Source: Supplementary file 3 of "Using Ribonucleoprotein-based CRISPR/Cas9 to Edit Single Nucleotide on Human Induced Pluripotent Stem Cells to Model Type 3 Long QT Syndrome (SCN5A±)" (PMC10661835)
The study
A protocol paper. The authors electroporate Cas9 protein, guide RNA and a single-stranded DNA template into healthy-control human iPSCs to introduce a heterozygous SCN5A variant (c.1231G>A; cardiac sodium channel), then differentiate iPSCs into cardiomyocytes with a commercial kit (Medium A on day 0, Medium B on day 2, maintenance medium from day 5).

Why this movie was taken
The paper gives no descriptive caption. From the text and frames it is most likely a culture of iPSCs put through the cardiac differentiation protocol, filmed as a single field by transmitted light (apparently phase contrast), with no fluorescent marker. Dark areas are denser or thicker material; the paper does not label them. Not stated: whether the cells are control or SCN5A-edited, the differentiation day, frame interval, playback speed and scale. A second movie (file 4) accompanies it; how the two differ is not stated.

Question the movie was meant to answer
What do the cells in this culture look like and do during the recording, and does this differ between parts of the field?

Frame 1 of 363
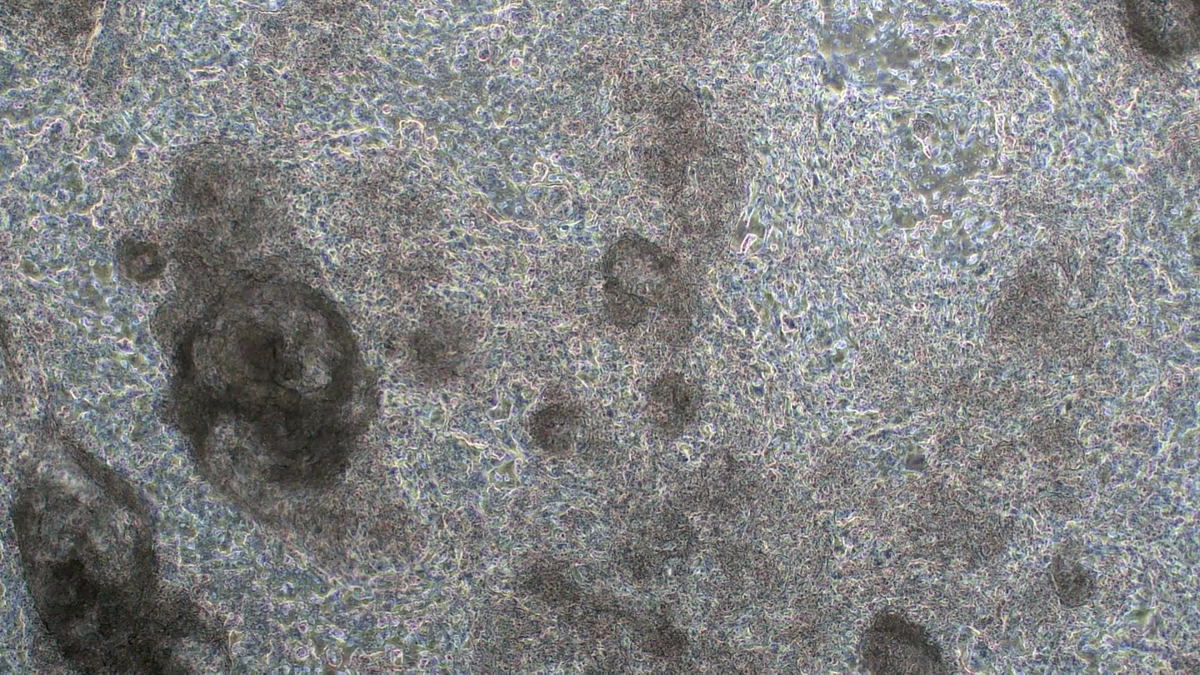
This culture is most likely human iPSCs that have been pushed toward heart muscle and have grown into a crowded, uneven tissue. Cardiac kits of this kind generally steer pluripotent cells through mesoderm to cardiac progenitors, often by turning Wnt signalling up and then down, and the progenitors then build sarcomeres. In working cardiomyocytes, sodium entry through Nav1.5, the SCN5A channel, drives the fast upstroke of the action potential. Calcium entry and release then make the sarcomeres shorten, and gap junctions pass excitation on so that neighbours contract together. Immature cells often fire without outside pacing, so the test here is whether any part of the tissue contracts, and whether separate parts do so together.

At the start, small, tightly packed cells form a nearly continuous layer, which thins in places to flatter, spread cells with gaps between them. Elsewhere cells have piled into mounds thick enough to block light, the largest with dark rims and paler interiors that may be folds or cavities. The mounds sit within the sheet, so they could pull on it if they contract. Density alone does not identify cardiomyocytes, since non-cardiac cells also pile up, and a single frame cannot show beating or reveal the genotype.

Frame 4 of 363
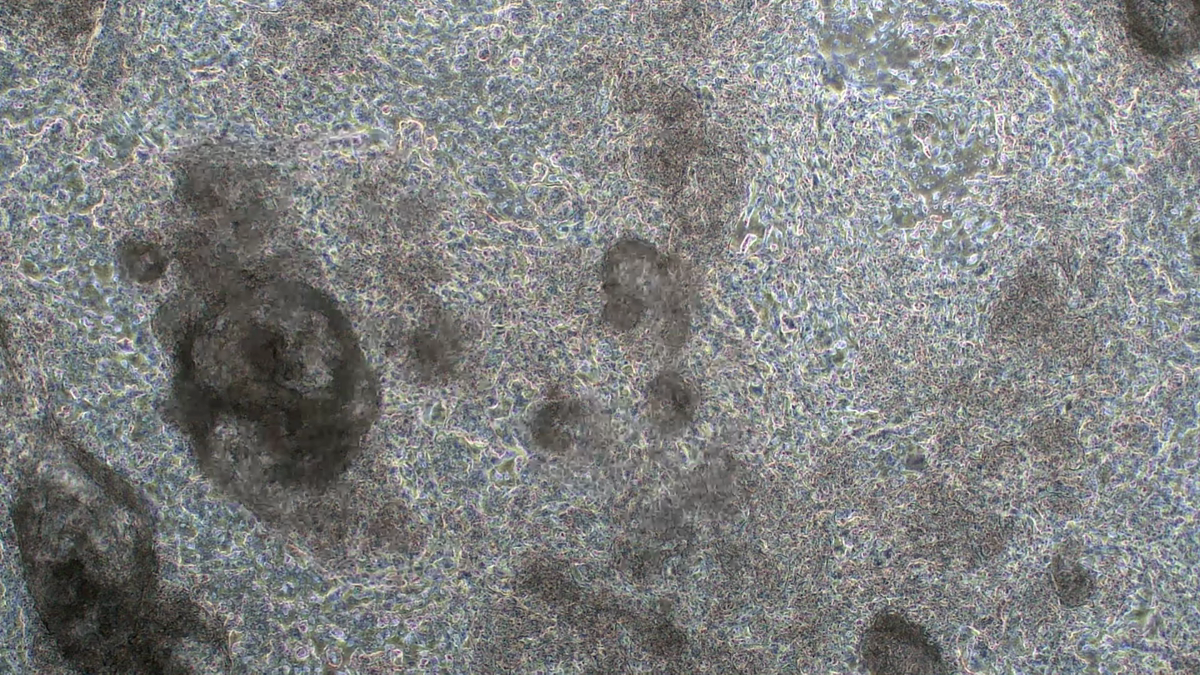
The crowded tissue has probably begun its first contraction. Each picture is held for two or three frames, so frames 1 to 3 show a single resting moment, and the movement begins somewhere between it and the picture at frame 4. By then the large mound has been carried toward the sheet beside it, its upper lobe has been drawn down toward it, and the two-lobed mound and the pair below it have moved toward each other. Each shift is small, about a hundredth of the large mound's width or less.

So fast an onset is too quick for cell migration and fits excitation spreading through coupled cardiomyocytes, with calcium release then activating their sarcomeres. The parts are not equally far along. The upper lobe and the dense tissue at the opposite foot of the large mound are nearly fully displaced, while the dense sheet beyond the two-lobed mound lags. That could be a spreading wave or tissue being dragged. The flat, spread cells and the separate dark mass next to the large mound stay still, which argues against a stage bump. Relaxation and a repeat are needed to call this beating.

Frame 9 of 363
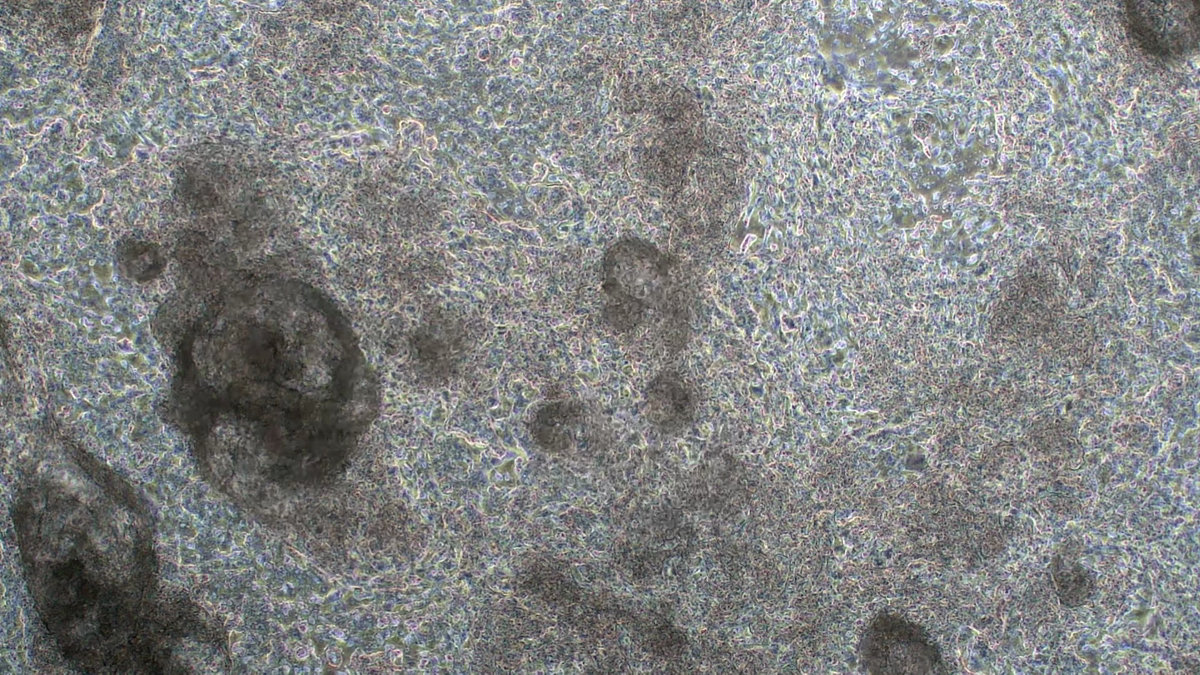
The tissue has passed its peak shortening and is already relaxing, though not everywhere. It is most contracted in the picture at frame 7, when the large mound and the central mounds have been drawn furthest toward the sheet between them. By frame 9 the movement averaged over the tissue is a little over half its full size.

The dense tissue at the foot of the large mound and the dense sheet beyond the central mounds have gone back about halfway or more. The two-lobed mound and the pair below it are still fully gathered. In cardiomyocytes, SERCA pumps calcium back into the sarcoplasmic reticulum and the sodium-calcium exchanger expels some, letting the sarcomeres lengthen. Regions that started later, or that clear calcium more slowly, would stay short longer; tissue that is only being pulled would follow its neighbours. The frames cannot separate these.

The large mound has moved almost as one body, so much of its motion is probably passive. A separate dense patch beyond the central mounds also shifts slightly, while the flat, spread cells remain still.

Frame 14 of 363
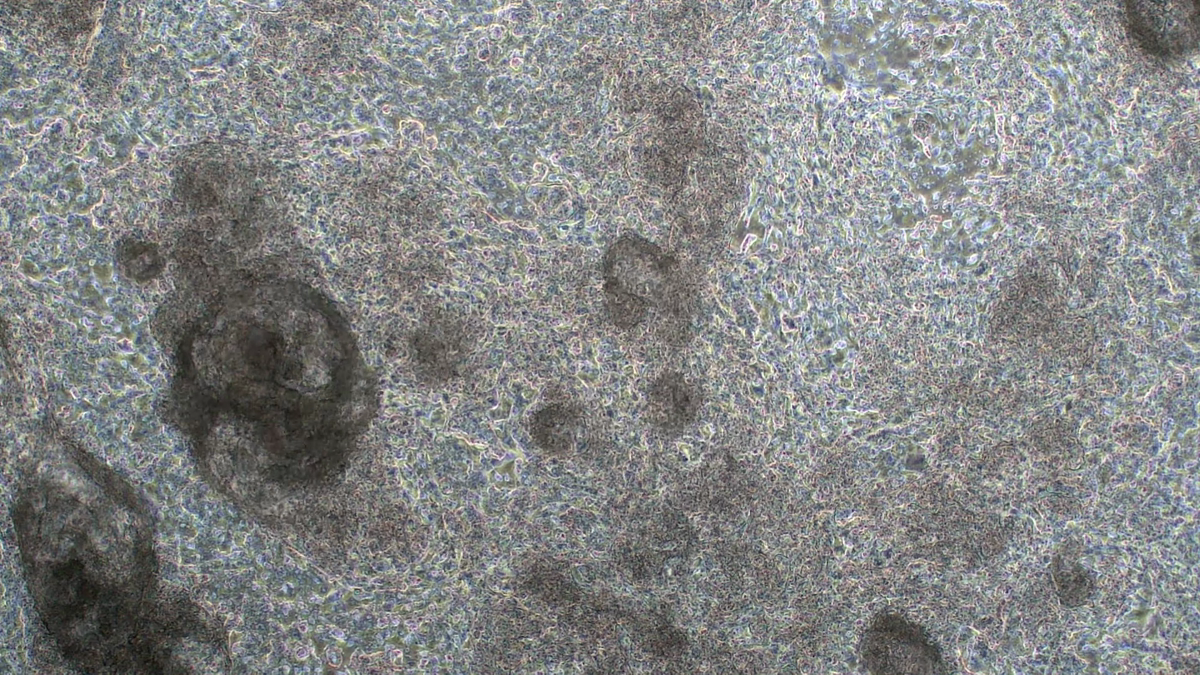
The tissue completes its relaxation and comes to rest. At frame 11 most of it is within about a fifth of its resting position, with the two-lobed mound and the pair below it the last to let go, and by frame 14 all of it is back. The two-lobed mound moves away from the pair, the outer member of that pair moves outward, and the large mound draws back from the faint mound beside it, so the gaps that closed during the contraction reopen.

This outward movement is the rest of the return stroke that had begun by frame 9. As calcium falls and cross-bridges release, stretched cells and matrix would pull the mounds back. The tissue between them deforms too, so passive recoil could carry non-contracting cells along. Relaxation takes longer than the onset did, as expected when calcium must be pumped away rather than simply released. The flat, spread cells stay put, arguing against stage drift. One contraction and relaxation still says nothing about rhythm; that needs a second cycle.

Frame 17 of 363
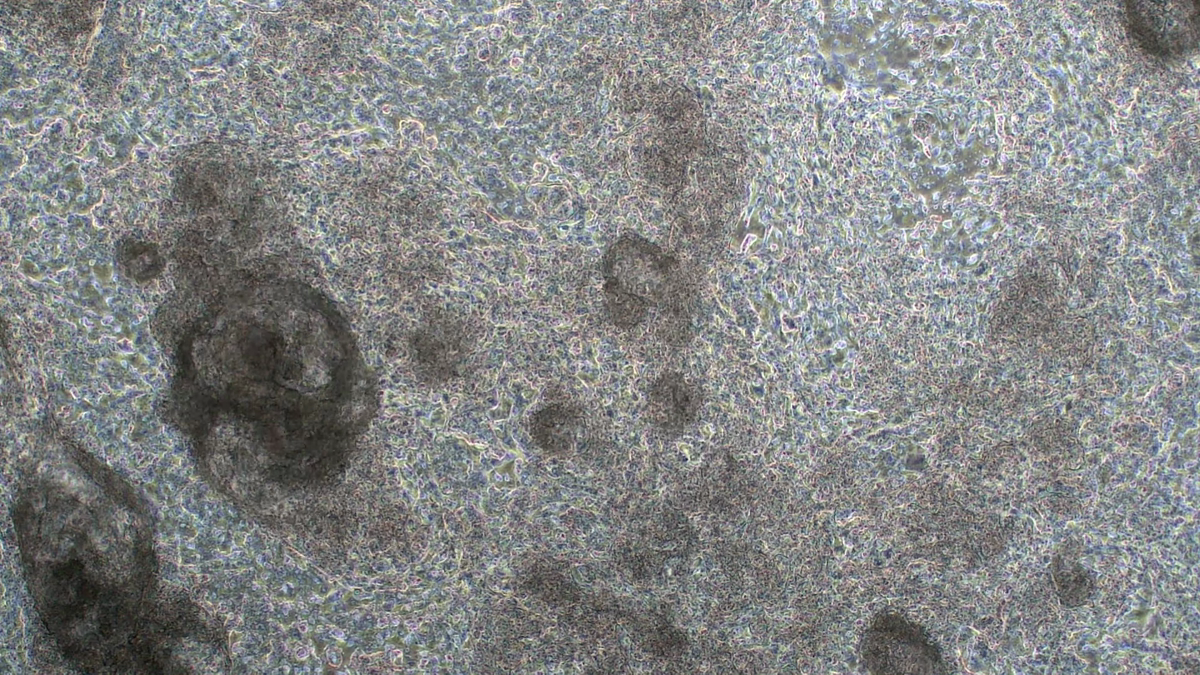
The tissue is at rest. From frame 14 to 17 the large mound, the two-lobed mound and the pair below it hold their positions, and the texture within them stays sharp. That supports the earlier reading that the outward shift had ended by about frame 14: the tissue settled rather than continuing to drift, as expected of an elastic sheet once its sarcomeres have released.

If these are cardiomyocytes, this is probably their diastole. Cytosolic calcium would be low and sodium channels available again, while any pacemaker-like cells depolarize slowly toward threshold. In other iPSC-derived cardiomyocytes, weak inward-rectifier potassium current leaves room for that drift, helped by the funny current and sodium-calcium exchange. None of this electrical activity is visible here, and the stillness alone cannot distinguish a pause between beats from an isolated movement that has finished.

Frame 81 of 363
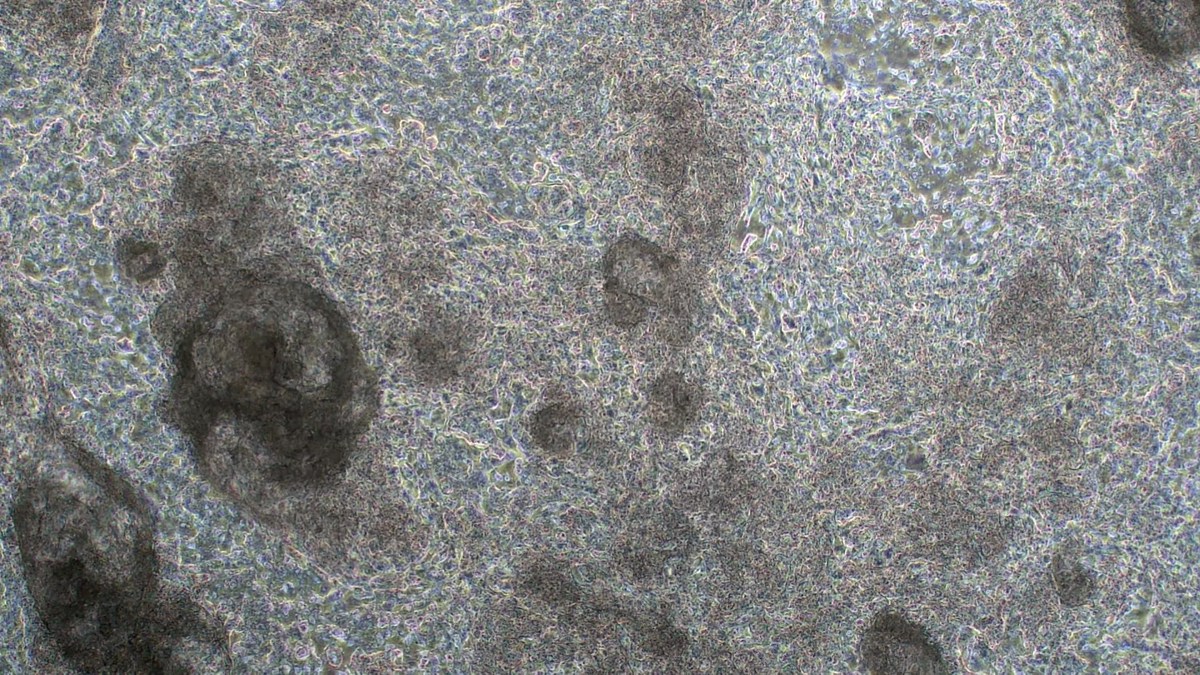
The tissue is now beating: since frame 17 it has contracted and relaxed four times, starting near frames 18, 35, 51 and 68. In the last of these the thick areas move abruptly by frame 69. The two-lobed mound shifts toward the pair below, and the outer member of that pair moves inward. Shortening peaks near frame 71, most tissue is easing by 74 while the two-lobed mound and the pair are still gathered, and all is at rest by about 79.

Four beats at intervals of about 16 frames make spontaneously active cardiomyocytes much more likely than an isolated disturbance. Probably some cells repeatedly drift to threshold and excitation spreads through gap junctions. In the picture at frame 51, which catches a beat partway, the foot of the large mound has almost finished moving while the two-lobed mound has gone about a third of the way, so the activity seems to spread outward from around the large mound.

At rest, the mounds match frame 17, so cells and matrix recoil elastically, while the flat, spread cells barely move. Neither the absolute rate nor sodium-channel function can be read from this.

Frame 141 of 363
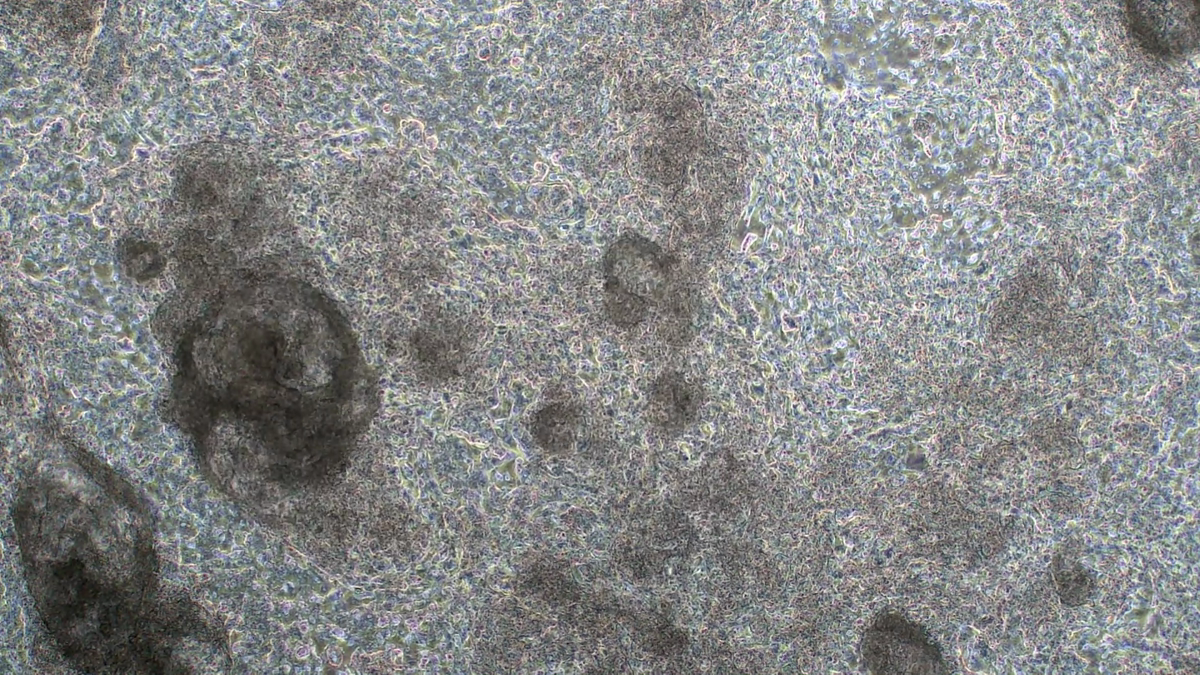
The tissue keeps beating without visibly changing its resting form. Four more contractions begin near frames 83, 100, 114 and 130, with no missed or extra beat. In the last, the thick areas are moving by 131, fully contracted by 134 and settled by 141. The onset is again quicker than the recovery: most of the shortening takes about two frames and most of the relaxation about four. This fits cardiac muscle, where calcium release is nearly explosive but its removal and cross-bridge release take longer.

The eight intervals since the first beat average just under 16 frames, ranging from about 14 to 17, and part of that scatter comes from pictures being renewed only every two or three frames. A single dominant pacemaker region probably sets the rhythm. The foot of the large mound and its upper lobe again move ahead of the two-lobed mound in the pictures at 99, 114 and 131.

The mounds return to their frame 81 positions, and the spread cells still barely move. Contraction is therefore reversible over many cycles, with no visible detachment or compaction. Repolarization, where type 3 long QT would act, remains unmeasured.

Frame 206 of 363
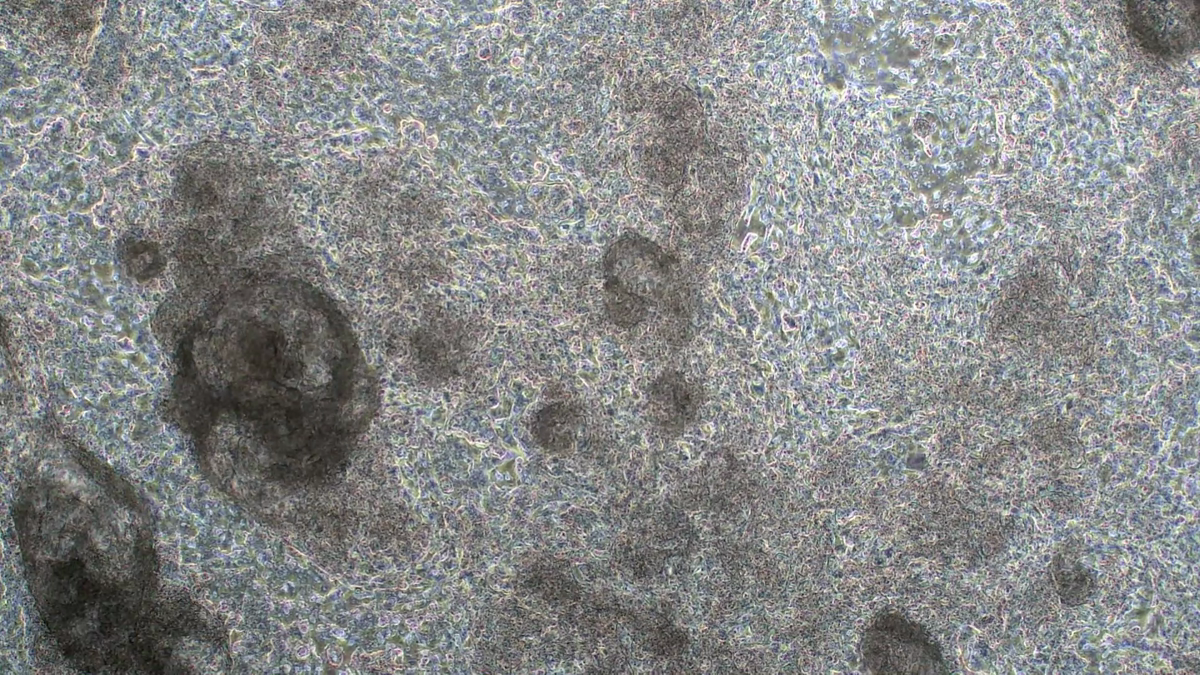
The tissue is still beating at a similar pace and returning to the same resting form, with contractions starting near frames 146, 163, 180 and 196. In the last, it rests through 194, is fully contracted by 199, and by 206 is almost settled.

The beat does not start everywhere at once. At 196 the dense tissue at the foot of the large mound has nearly completed its movement and the upper lobe most of it. The large mound and the faint mound beside it are about halfway, the two-lobed mound just over a third, and the dense sheet beyond it has barely begun. The same order held at 146, so it is unlikely to be a compression delay. Slow conduction through weakly coupled cells could produce it. The large mound is partly towed by its neighbours, so pulling also contributes. The separate patch beyond the central mounds moves only after the rest is nearly fully contracted.

Relaxation has its own order: at 204 the foot has mostly let go, while the two-lobed mound and the pair below it are still largely gathered. Resting positions match frame 141, with no visible fatigue, compaction or detachment.

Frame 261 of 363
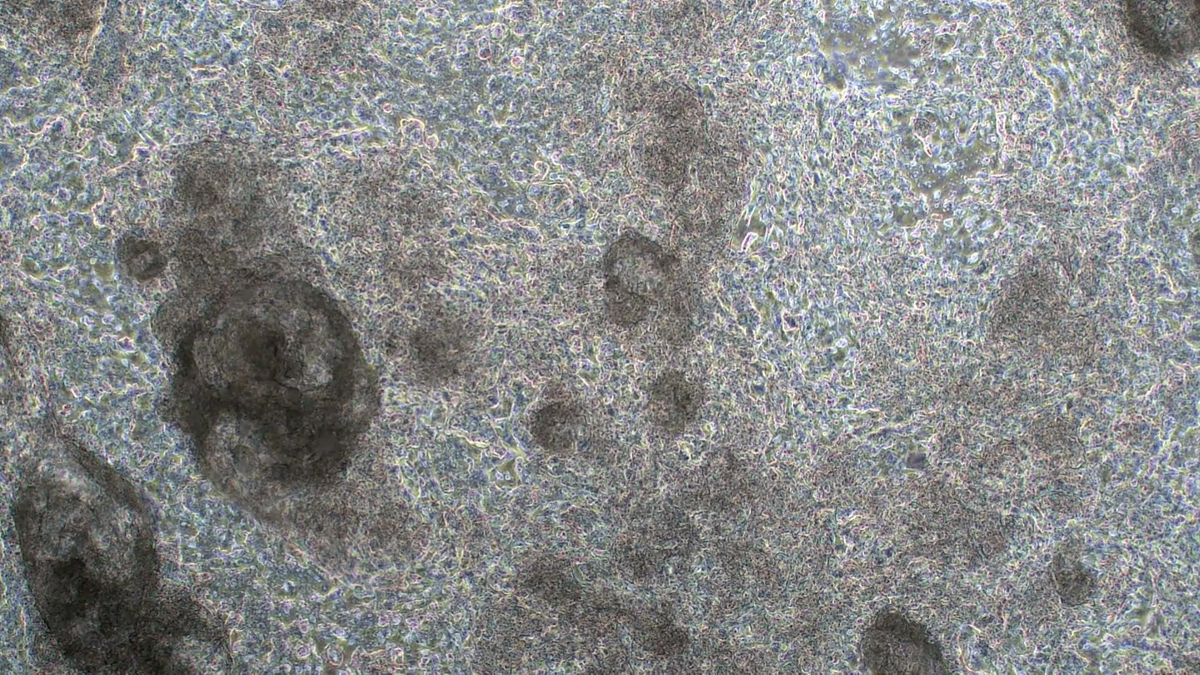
The tissue is still beating, with neither its pace nor its resting form visibly changed. Contractions start near frames 213, 230 and 246, and a fourth is beginning at 261. In the beat at 246 the tissue is fully contracted by 248. The two-lobed mound, drawn toward the pair below it, is still gathered at 251, eases back from about 253 and rests by 258.

The order of activation is repeated. At 246 the foot of the large mound has made about three quarters of its movement and the upper lobe almost half, while the two-lobed mound has hardly started. At 261 the foot is already about halfway through its movement while nearly everything else is still. A fixed order from beat to beat suggests a stable pacemaker region near the large mound, perhaps in the tissue at its foot, with excitation spreading from there. The earliest movement need not mark the pacemaker exactly, since softer or less anchored tissue shows shortening sooner.

Positions at rest match frame 206 and the flat cells stay still, so calcium cycling and energy supply are apparently keeping up. None of this identifies the genotype.

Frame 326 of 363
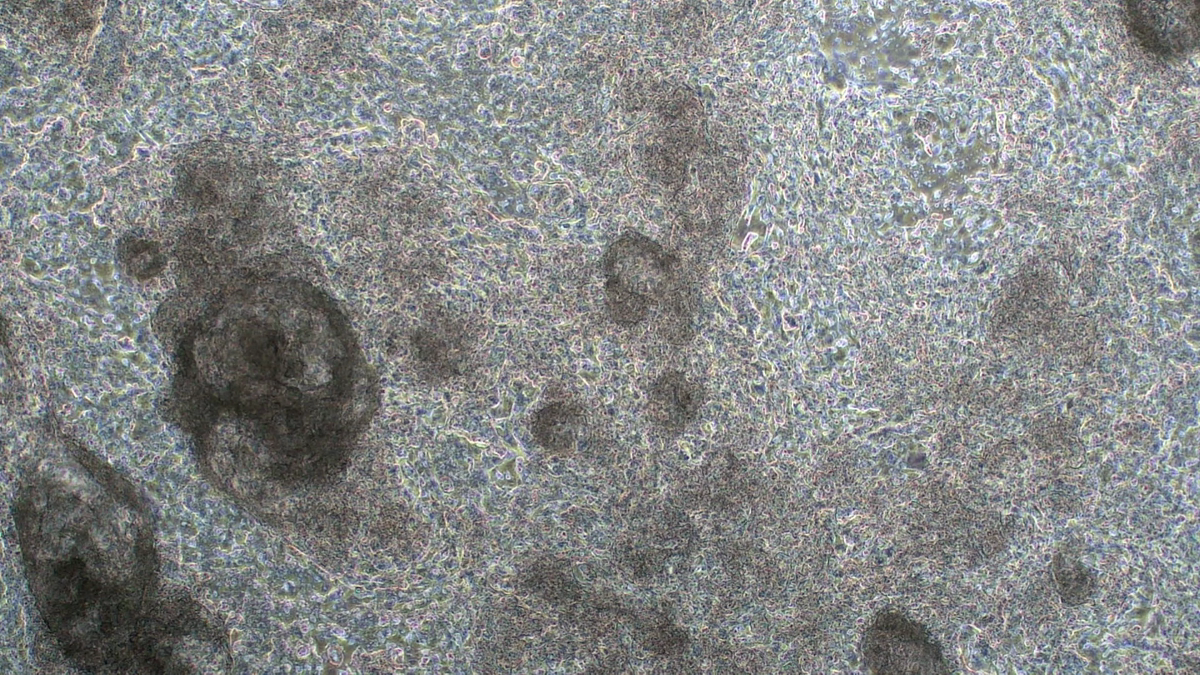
The tissue is still beating and returning to the same resting shape, with contractions near frames 262, 279, 297 and 314. In the last, the two-lobed mound is drawn toward the pair below it by frame 316, eases back over roughly 318 to 323, then rests. This contraction looks only about half as long as the others, but it peaks and relaxes normally, so a picture was probably lost in recording. The mounds and the gaps between cells then match their earlier resting positions, while the flat, spread cells stay put.

The cycle remains about 16 to 18 frames, as expected if one pacemaker region recovers and reaches threshold at a steady rate. At 313 the foot of the large mound has begun to move while the rest is still, in line with the earlier order of activation.

None of these beats shows a second twitch during relaxation. In type 3 long QT, persistent late sodium current prolongs the action potential, and iPSC-derived cardiomyocytes with another SCN5A variant showed spontaneous early afterdepolarizations (PMC4724360), which can produce such extra movement. Its absence here does not rule out the variant, because prolonged repolarization need not visibly alter contraction.

